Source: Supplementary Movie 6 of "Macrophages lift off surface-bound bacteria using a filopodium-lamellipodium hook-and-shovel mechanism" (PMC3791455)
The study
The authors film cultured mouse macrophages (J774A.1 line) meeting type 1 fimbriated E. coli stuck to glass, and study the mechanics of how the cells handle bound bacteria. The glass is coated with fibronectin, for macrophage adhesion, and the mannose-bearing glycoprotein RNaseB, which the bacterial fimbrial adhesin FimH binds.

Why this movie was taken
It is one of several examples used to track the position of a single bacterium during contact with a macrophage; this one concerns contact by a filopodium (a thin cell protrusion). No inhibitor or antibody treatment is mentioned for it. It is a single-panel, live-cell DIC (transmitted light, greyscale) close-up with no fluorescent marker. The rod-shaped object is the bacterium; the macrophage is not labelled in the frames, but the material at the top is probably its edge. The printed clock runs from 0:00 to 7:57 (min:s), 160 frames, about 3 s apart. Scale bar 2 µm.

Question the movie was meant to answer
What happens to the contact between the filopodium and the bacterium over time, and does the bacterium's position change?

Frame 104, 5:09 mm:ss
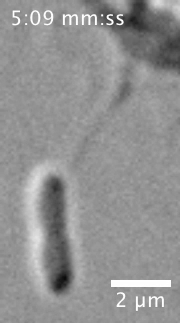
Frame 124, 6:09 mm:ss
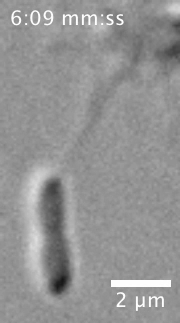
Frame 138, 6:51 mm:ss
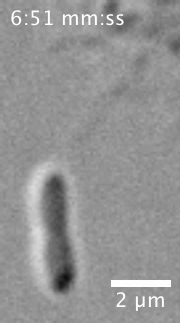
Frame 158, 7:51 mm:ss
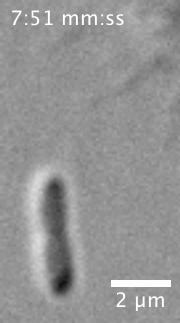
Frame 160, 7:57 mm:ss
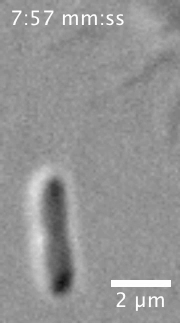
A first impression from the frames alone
Small abrupt turn of the bacterium in the seconds when the filopodium slides off its pole. Seen: the filopodium swings off the pole between about 6:27 and 6:39. In the notes' measurements the rod's far half shifts about 0.07 µm by 6:33 (about 1.5° turn), and the near half follows by 6:39. Stage drift alone does not rotate one rod. Inference: fimbrial tethers to the coated glass may have relaxed or given way as the load changed, so the release could be a force readout otherwise hidden in the slow wander. It is a single event near the measurement limit, and the contact is at the near pole while the far half moves first, so coincidence is possible.

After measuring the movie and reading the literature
Tethered bacterium jumps as macrophage filopodium slides off
In the one event filmed, a bacterium stuck to glass turns abruptly by about 1.6 degrees (75 nm at one end) while a macrophage's thin protrusion slides off its other end, but two of seven other bacteria in the field also jump, one at the same moment, so the protrusion cannot be named as the cause.

Whether the filopodium caused the turn cannot be told from these files: there is one release event, and the available control went against a specific effect.

A macrophage filopodium touches the upper pole of an E. coli rod stuck to mannose-coated glass. The first reader noted a small turn as this contact ended. The turn is real. Between frames 131 and 132 the rod rotates by 1.65°, the largest of 159 steps. Its far half moves 75 nm while it pivots near the contacted pole, and the near pole follows by about 37 nm two frames later. That second step would not stand out alone. Both edges of the rod move and the shift grows smoothly along its length, which argues against a halo or compression artefact. The far pole also darkens a little, so some tilt or focus change remains possible.

The movie is a close-up from Supplementary Movie 2, where the same step is seen with other bacteria as reference. That is a check on the pixels, not an independent repeat. Most of the rod's slow wander is stage drift, 90% of it in y; the step is not. After correction the rod sits about 30 nm toward the cell in frames 129-131 and loses this offset at frame 132. I noticed this afterwards, and a single earlier frame was as large.

The filopodium sweeps along the pole from about frame 127 and fades there over 134-136. The main turn therefore happens while it slides, before it is lost, and the sideways direction is not that of a simple recoil away from the cell.

Two of seven comparison rods, with no visible contact, make steps as large, three events in 110 frames. One of them, about 22 µm away, moves 77 nm in the same direction within the same 6-12 s. Medium was flowing. A shared jolt of weakly tethered rods, or coincidence, is at least as likely as a filopodium effect. Tethers yielding in steps is the common element, but tethers, adhesin and force are all unseen here.

Fig. 2a of the source paper plots this rod's lower pole too coarsely to show the step and reports no displacement; its conclusion about pick-up is not contradicted. Nanometre shifts of attached bacteria by tether detachment and re-attachment are described in PMC5491521. What remains new is one such turn of a fimbriated rod at the time a filopodium slides off. Many release events in raw images, with fiducials and flow stopped, would decide it.

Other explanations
1. Spontaneous or flow-assisted tether step that coincides (about 0.3). For: 3 comparable events in 2 of 7 comparison rods over 110 frames; flow is on (0.1 ml/min, printed on Movie 2, the parent recording). Against: it leaves the offset toward the cell and the timing to chance.
2. A shared jolt (flow pulse, stage or focus knock) moving weakly tethered rods (about 0.35). For: C (+77 nm) and weakly neighbour F (about 30 nm, its largest step of the series) move in the same x direction at the same moment. By rough count, 3 events in 110 frames give about 8% chance that some neighbour steps within one frame of the target. Against: A, B, D, H and J do not jump then (four of these set the drift reference, but their raw tracks are also smooth).
3. Stage drift alone (under 0.02): it cannot turn one rod.
4. DIC halo, focus or compression (about 0.05): both edges move and noise is fresh. Both movies come from one recording, so a focus change at acquisition is not excluded.
5. Tracking bias from the filopodium beside the near pole (under 0.03 for the first step; more possible for the near-pole step): the far half, away from it, moves first.

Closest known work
Nearest, opened in passages: PMC5491521. Same: attached bacteria held by several reversible tethers shift by nanometres as tethers detach and re-attach, with no host cell needed. Different: the strains tabulated in what I read are cocci on glass; no rod angle, no mannose coating, no filopodium.
Source paper PMC3791455 (opened): same rod, reported as undisplaced.
Openings seen only: PMC4263163, pilus-driven slingshot moves in Pseudomonas, an active mechanism; PMC6689027, pulling forces on filopodia through trapped beads.
What is left as new: one pole-by-pole turn of a fimbriated rod at the time a filopodium slides off, cause unproven.

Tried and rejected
Skipped codec blocks: rejected. Background texture as fiducial: aligns no better with the rod than with the camera, useless. Filopodium position against rod angle: no level correlation, weak in differences. Bottom dark spot: somewhat darker after the step (29.8 to 21.1, SD 4.4), so a small tilt or focus change of the far pole is possible. Movies 4 and 5 as null: unsuitable. Large-box fits in Movies 2 and 3: some spoiled by neighbours or the annotation arrow; redone with tight boxes in Movie 2 only; rod E and the dust discs were not trackable. A check returned nothing; a check stopped early.

